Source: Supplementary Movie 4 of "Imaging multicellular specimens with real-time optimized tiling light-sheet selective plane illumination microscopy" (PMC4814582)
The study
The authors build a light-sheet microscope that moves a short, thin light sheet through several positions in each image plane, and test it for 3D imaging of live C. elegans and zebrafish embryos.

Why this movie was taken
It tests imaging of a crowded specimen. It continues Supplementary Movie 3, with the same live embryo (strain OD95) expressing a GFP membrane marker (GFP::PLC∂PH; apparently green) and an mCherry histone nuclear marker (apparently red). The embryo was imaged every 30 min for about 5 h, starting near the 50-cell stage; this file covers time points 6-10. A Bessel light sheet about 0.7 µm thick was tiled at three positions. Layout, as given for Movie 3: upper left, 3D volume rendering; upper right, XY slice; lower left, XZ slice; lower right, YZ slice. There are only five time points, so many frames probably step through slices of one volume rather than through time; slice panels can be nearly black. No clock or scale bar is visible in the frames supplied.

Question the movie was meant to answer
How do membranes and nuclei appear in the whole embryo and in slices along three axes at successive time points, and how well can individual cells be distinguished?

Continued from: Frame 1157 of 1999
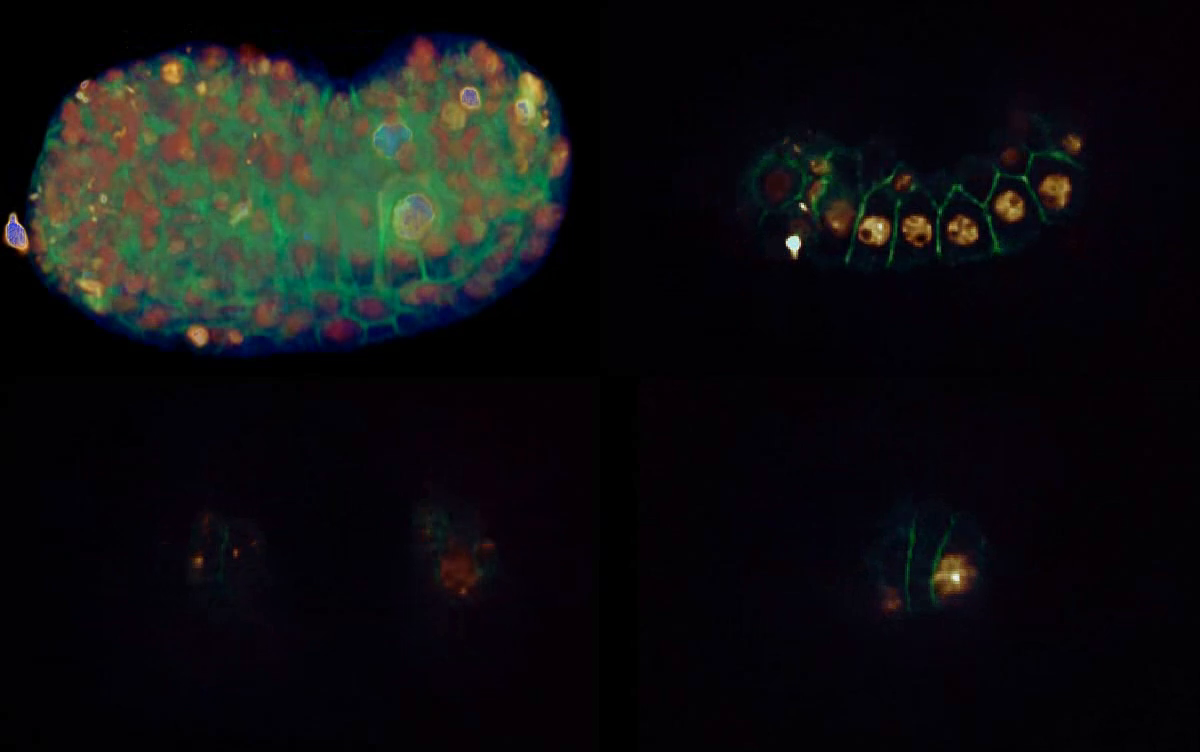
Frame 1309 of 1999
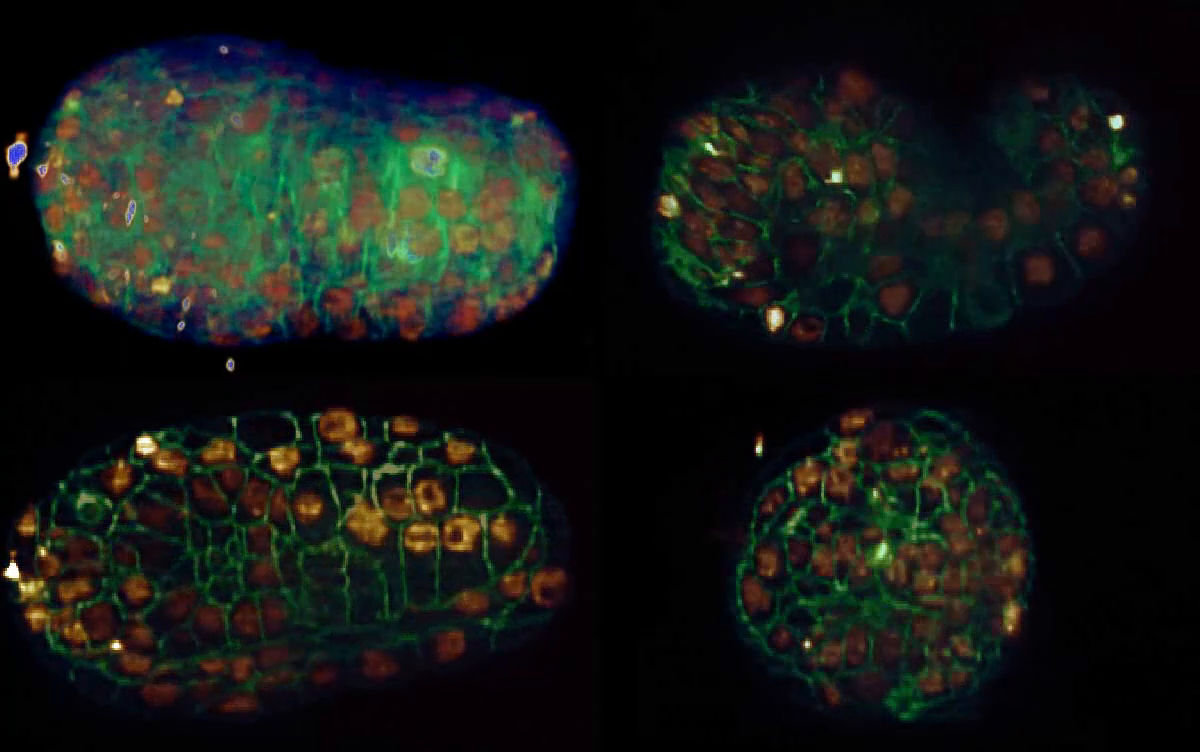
The embryo has advanced, apparently to time point 9: the rendering changes abruptly and the slices restart. Its ventral bend has deepened. In the same view as time point 8, the cleft now reaches about 9-10% of body length rather than 7%, and XY shows a wide gap between head and tail.

The dorsal epidermis keeps its new order. The first XZ planes, entering opposite the cleft, cut evenly spaced, nearly parallel walls running across the body, with nuclei mainly to one side of them. This strengthens the case for interdigitation, in which left and right cells wedge between one another, though no cell is seen moving. Deeper planes reveal near-rectangular cells in rows along the sides, and in the head a cluster of narrow profiles around the pharyngeal midline, as the earlier rosette predicts.

Also in the head, one small body among crowded nuclei in YZ is intense in both PLC∂PH and histone. It is too compact for converging pharyngeal membranes and is more likely the remains of a dying cell.

Several saturated bodies lie just outside the embryo's surface. They are probably shed corpses or polar bodies rather than dividing cells, but these markers cannot distinguish them.

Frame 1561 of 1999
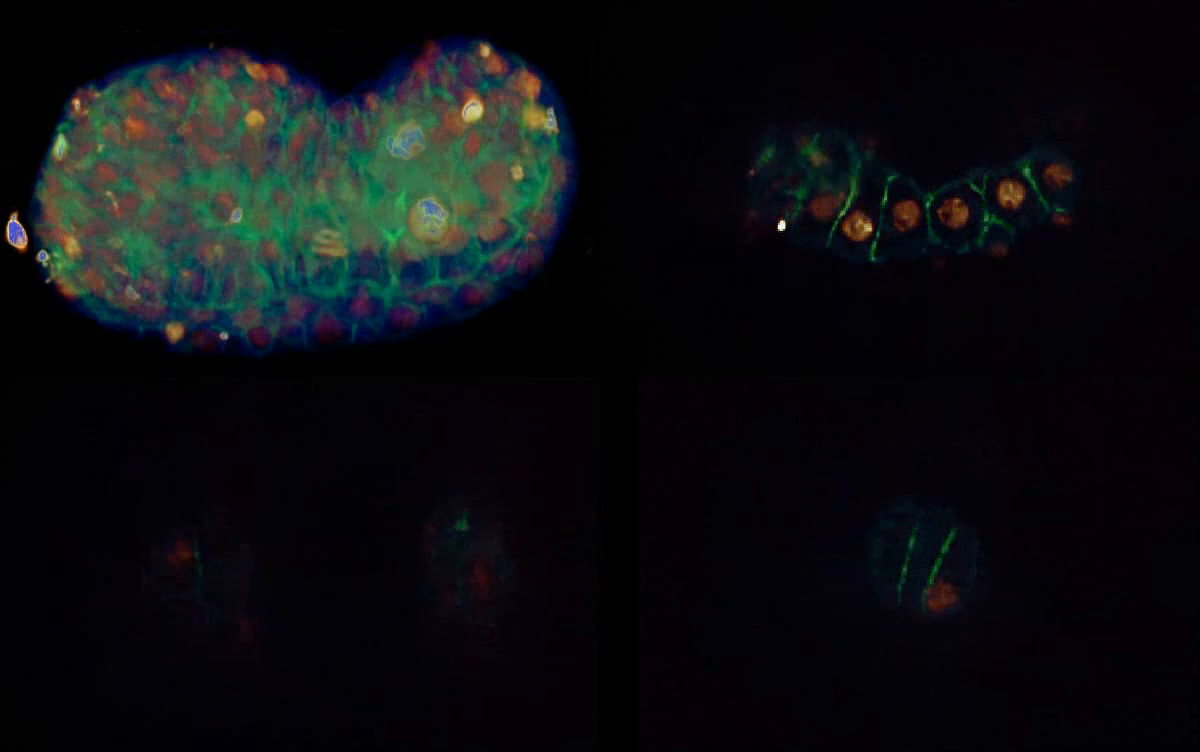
The embryo has probably not developed further here, but the planes crossing time point 9 show a cell dividing at the front of the probable gut. A saturated histone bar lies alone in a large clear cell there, edge-on in XY and YZ across many planes, as a metaphase plate would be. It lies along the body axis, so the spindle points dorsoventrally. That suits an anterior 'star cell', one of four gut cells that divide after the gut polarises, the front ones dorsoventrally (PMC8245128); identity is unproven.

The germline precursors do not yet show separate lobes. Large PLC∂PH-bounded compartments without a nucleus appear in XZ, XY and YZ, but stepping through XY, one such outline acquires its saturated nucleus on the ventral side. Each cell is thus broad, with its nucleus to one side and its cytoplasm pressed between gut cells, without a waist.

As the planes leave the far flank, five or so large, round nuclei lie in single file between nearly straight walls. This repeats time point 8's row, so the probable seam cells have kept their order. Mid-body XY confirms the deeper bend, the cleft reaching about 10-12% of body length, and XZ again cuts head and tail as separate masses.

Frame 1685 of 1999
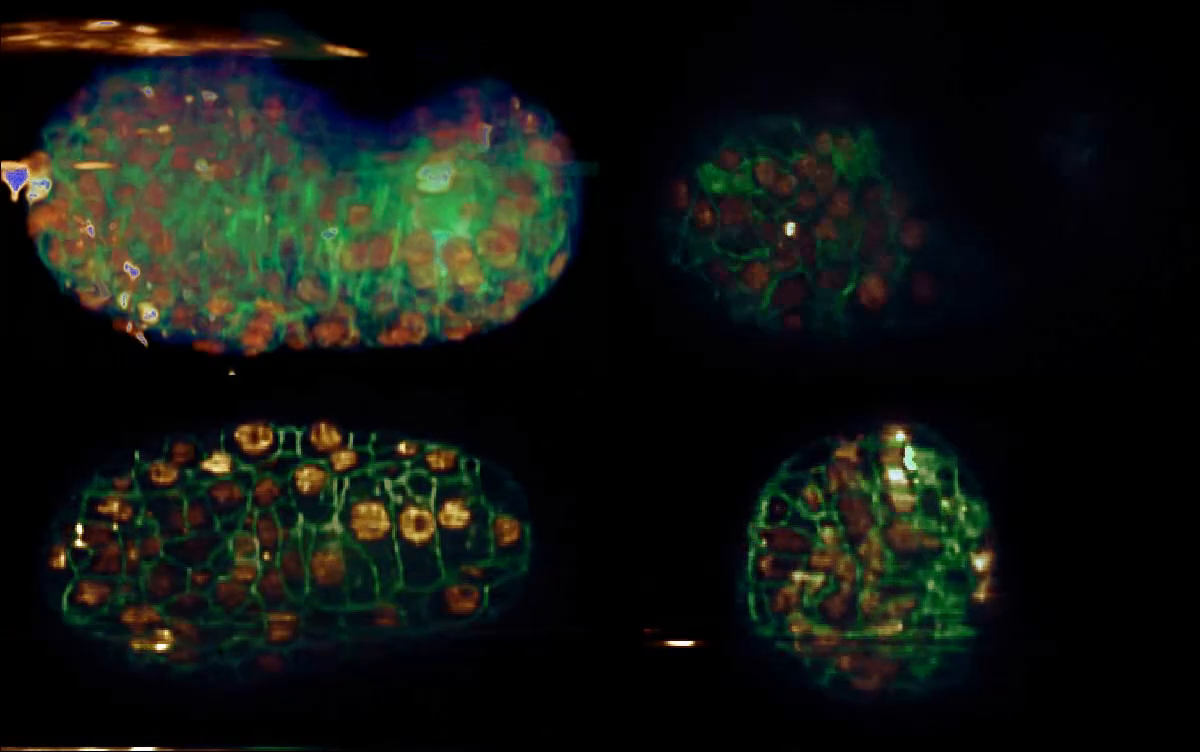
The embryo has apparently reached time point 10, since the rendering changes abruptly and the slices restart. It has bent further: in the same view as time point 9, the ventral cleft has deepened from about 9-10% to 14% of body length. The embryo's overall length is almost unchanged within the eggshell, so a longer body would have to curl, but elongation itself is not measured. XY cuts the head's crowded small cells while the tail is barely entered.

The dorsal epidermis has kept its order. XZ first enters through evenly spaced, parallel walls with small nuclei along one side, as at time point 9, fitting interdigitated cells although none is seen moving. Below, large straight-walled cells with big nuclei in a row probably form the intestine. Nuclei along one lateral edge have histone-poor centres, suggesting interphase epidermis.

In the rendering, a rounded, strongly PLC∂PH-labelled bulge adjoins a germline candidate. It could be a lobe, but overlap in this view hides how it is attached. Compact saturated histone bodies cluster around the head, probably corpses or polar bodies. The flat bright sheet is probably one aberrant image plane, and jagged YZ outlines alone cannot establish muscle twitching.

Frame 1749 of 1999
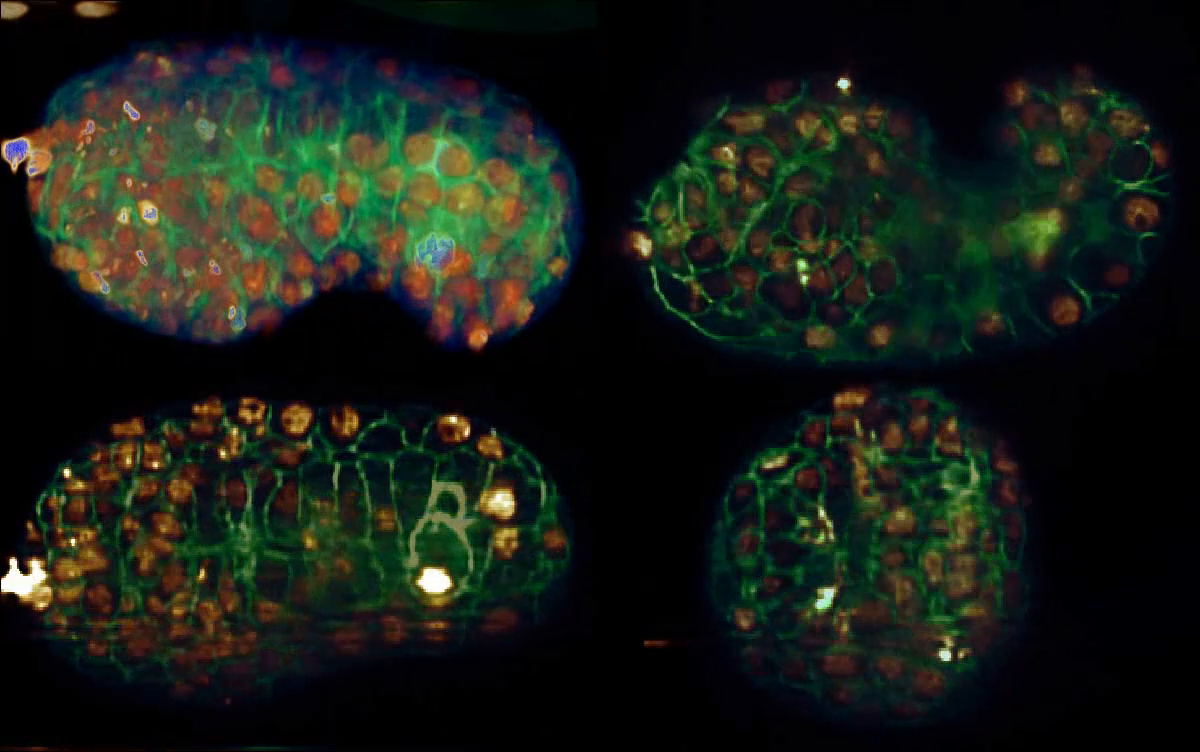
The embryo has probably not developed over this stretch; the planes move inward through time point 10 and show its digestive tract organised around a midline. In XZ, narrow cells first converge on a shared centre in the probable pharynx, then on a membrane-rich line along the body axis, with walls extending to either side. That fits apical surfaces meeting where the lumen will form, although no marker here shows polarity. Farther back, large nuclei and straight walls continue the intestine.

A round, nucleus-free compartment within strong germline-like PLC∂PH widens plane by plane, then its outline reaches a saturated nucleus at its ventral edge. It is therefore part of that germ cell, whose cytoplasm bulges toward the gut on the dorsal side of the nucleus. A smaller compartment with the same strong membrane adjoins it. No nucleus has yet appeared inside, so it could be a lobe or the tip of the second germ cell.

XY now cuts head and tail together around the ventral cleft, confirming the bend within a single section.

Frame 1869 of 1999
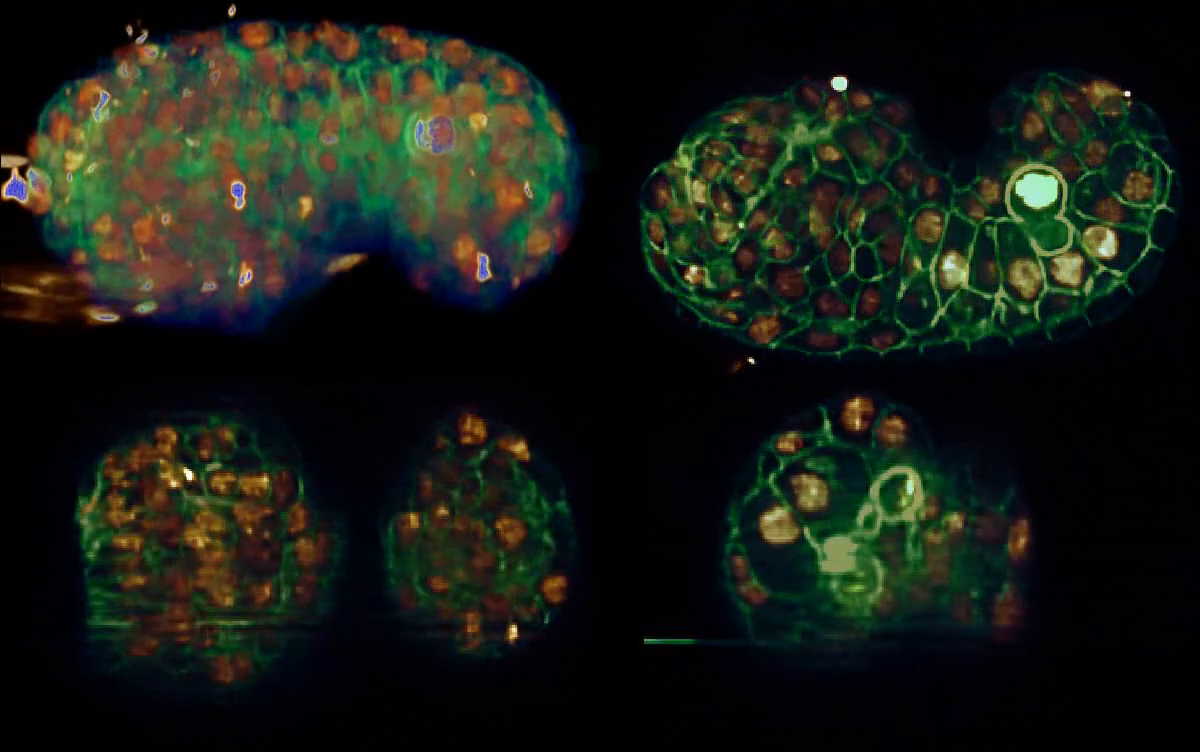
The embryo has probably not developed further here, but deeper planes through time point 10 catch a germline precursor putting out a lobe. XY crosses one saturated germline nucleus, then the nucleus-free cytoplasm of that cell, then the second cell as a figure of eight: one chamber holds its nucleus and the other, without a nucleus, pushes between gut cells. One strong PLC∂PH outline runs round both and pinches at a waist, and no membrane crosses the waist, so the lobe is still joined to its cell by an open neck. At time points 7 to 9 the same cell was oval or tapered, without a waist. In C. elegans, these lobes form after the bean stage and gut cells later cut off and digest them, removing germline mitochondria (PMC9536838); severing is not seen here.

Large, bright nuclei in thin-walled cells form a row between the germ cells and the dorsal side, fitting the intestine that would receive those lobes. Farther forward, YZ catches narrow cells meeting at one central point, so the pharyngeal rosette has persisted. XZ again separates head from tail as it passes through the ventral cleft.

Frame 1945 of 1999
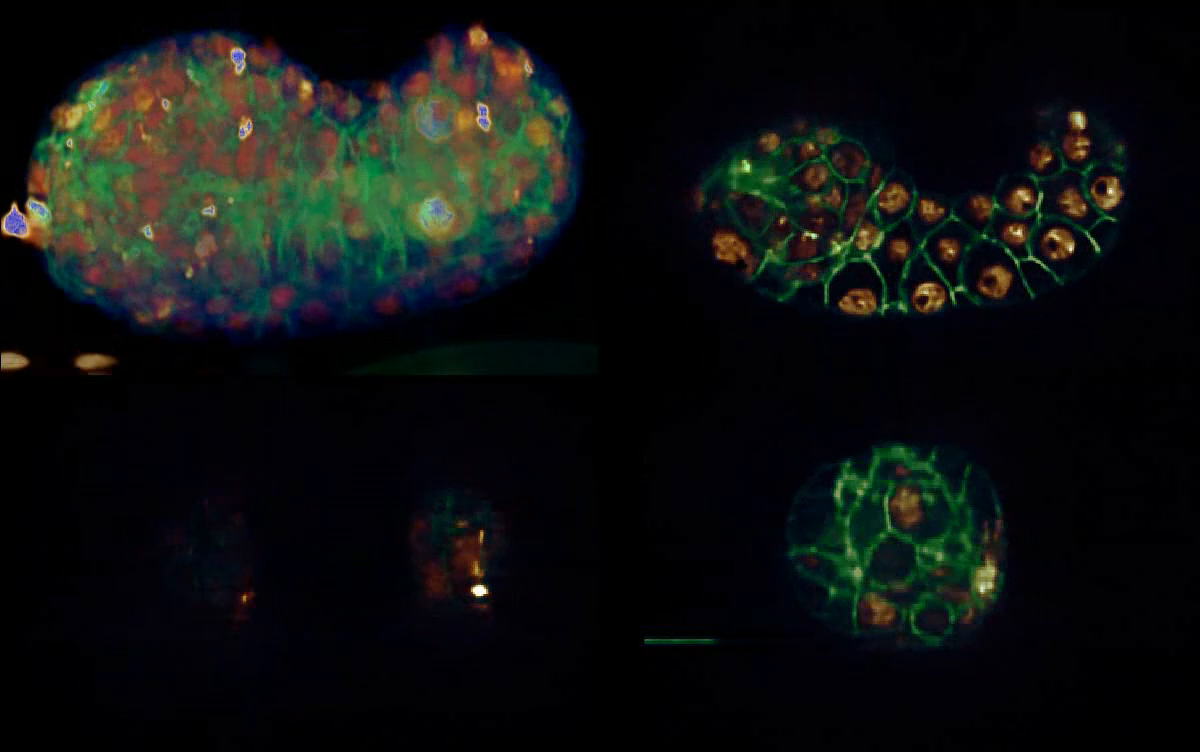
The embryo has probably not developed further here, but the planes finish crossing the germ cells at time point 10 and show that both bulge toward the gut. YZ cuts both saturated nuclei at once, each at the side away from the gut and continuous with a nucleus-free compartment beside large gut-like nuclei. The more sharply pinched cell is the one that formed a figure of eight in XY; a few planes on, its lobe and nuclear part separate into two closed outlines, as happens when sections leave a neck. The other cell's waist is slighter. The two nuclei are no farther apart than at time point 7, so lobes have formed without pushing the cell bodies apart.

Toward the tail, YZ meets a tight cluster of bright nuclei, probably the posterior intestine.

At the far flank, the probable epidermis again forms ordered rows along the bent body: large cells on the convex side, smaller ones toward the cleft. Many nuclei have histone-poor centres, fitting interphase. The probable seam row thus persists, though fate is unlabelled.

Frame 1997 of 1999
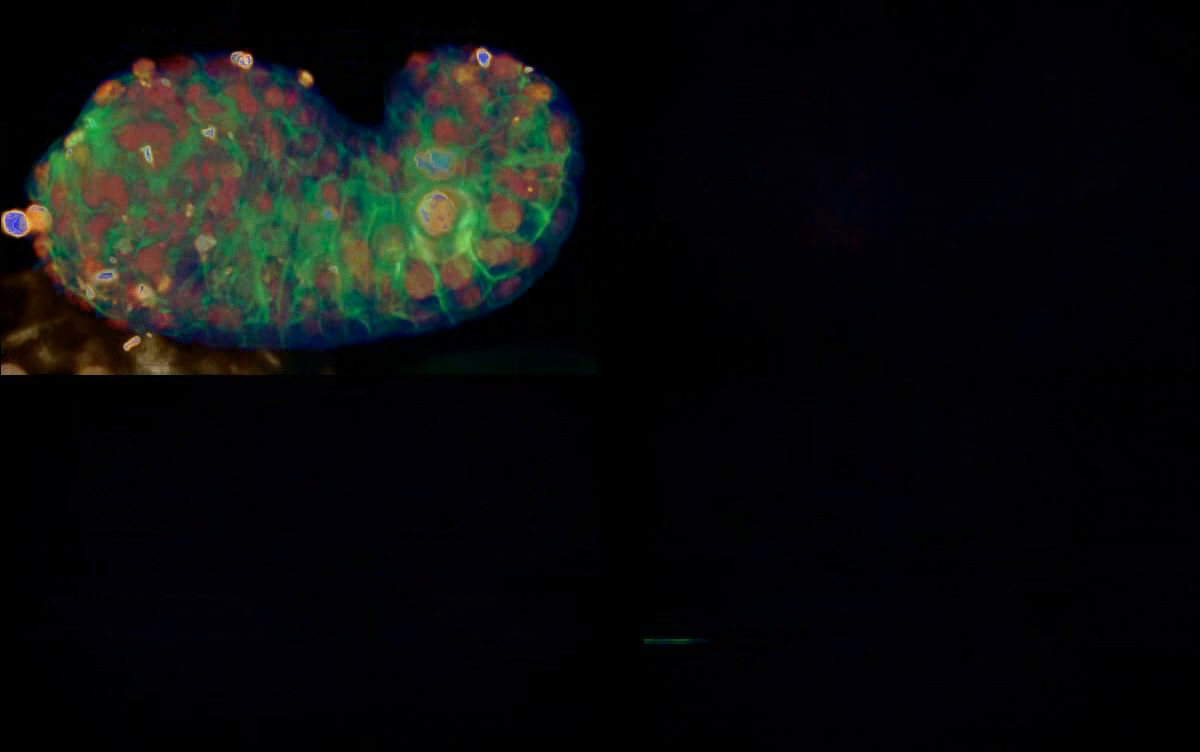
The embryo has probably not developed further here; the planes leave time point 10, and its outermost flank cells fit a lateral seam. As XY moves outward, several epidermal rows give way to about five large cells in single file along the bend. Their walls are nearly straight and most nuclei intact, some with histone-poor centres. This is the order seen at time points 8 and 9, so the row has probably been kept rather than rebuilt.

At the tail end, YZ passes from clustered nuclei to long, parallel walls with few nuclei, as expected if elongated epidermal cells wrap it.

The rendering turns until one germline nucleus stands out within a thick PLC∂PH ring, with gut-like cells fanning around it. The second nucleus now appears closer, but viewing angle explains this, not migration.

Across the five time points, bending is the clearest change: the ventral cleft stayed near 3% of body length through time point 7, then deepened to about 7%, 9-10% and 14%. A germline lobe on an open neck appears only at the last. Cell fates and deaths remain unproven.

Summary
The embryo builds its body by dividing and rearranging cells inside a fixed eggshell. PLC∂PH outlines their membranes and histone marks their nuclei. The movie samples five states, about 30 min apart; each volume is shown while the rendering makes one full turn, so views 400 frames apart can be compared directly.

At about 2.5 and 3 h past the 50-cell stage (time points 6 and 7, frames 1-721), an outer layer of columnar cells surrounds large internal cells, the future ventral flank dips by only about 3% of body length, and two bright, touching cells, probably Z2 and Z3, lie against probable gut. By about 3.5 h (frames 941-1157), the dip is a 7% cleft, the dorsal layer is thin with walls running across the back, narrow cells form a probable pharyngeal rosette, and lateral epidermis lies in single file. At about 4 h (frames 1309-1561), the cleft reaches 9-10% and a probable gut cell is in metaphase. At about 4.5 h (frames 1685-1997), it reaches 14%, and a germ cell carries a lobe on an open neck. In C. elegans, epidermal rearrangement and actomyosin contraction shape the body; here only before-and-after states of the rearrangement are seen, and contraction is not reported.

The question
The movie answers this partly. Slices separate most cells: membranes appear as thin, closed outlines around single nuclei in XY and XZ at frame 577, along the lateral row at frame 1157, and in XZ at frame 1685. Whole-embryo renderings show the deepening bend and bright germ cells (frames 1, 801, 1201, 1601), but deep membranes merge into haze, so crowded cells cannot be followed there. Small head cells remain hardest to separate, and YZ at frame 1685 is streaked and jagged. Three axes and neighbouring planes were needed to show that the germ cells touch (frame 721) and that an empty-looking compartment belongs to a nucleated cell (frames 1445, 1853). Some cells are caught in metaphase, but 30 min intervals and the absence of cell tracking prevent the movie from showing divisions through, lineages or movements, and nothing measures segmentation accuracy.

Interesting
Germline lobes appear between time points 9 and 10. At time points 7-9 each germ cell has its nucleus to one side and no waist (frames 625, 1057, 1445); at time point 10 one is a figure of eight, its lobe still open to the nuclear part (frames 1849-1869). I am confident of the shape, less of when it arose. Lobes normally form after the bean stage and are cut off by gut cells (PMC9536838). Imaging every minute with a germline-only membrane marker and a gut marker would show both steps.

The two germline candidates are far brighter in both markers than somatic cells (frames 577, 1157, 1997). Continued pie-1-driven expression or less dilution by division could explain this. Photoconverting existing reporter would separate new synthesis from retention, while P-granule labelling would test identity.

The dorsal epidermis changes from two columnar rows meeting at the midline (frame 429) to low cells spanning the back (frame 829), within about 30 min. It is probably dorsal intercalation. A lateral row, probably seam cells, then keeps its order as the body bends (frames 1157, 1561, 1965). Junction labelling and a seam reporter, tracked through bending, would test both.

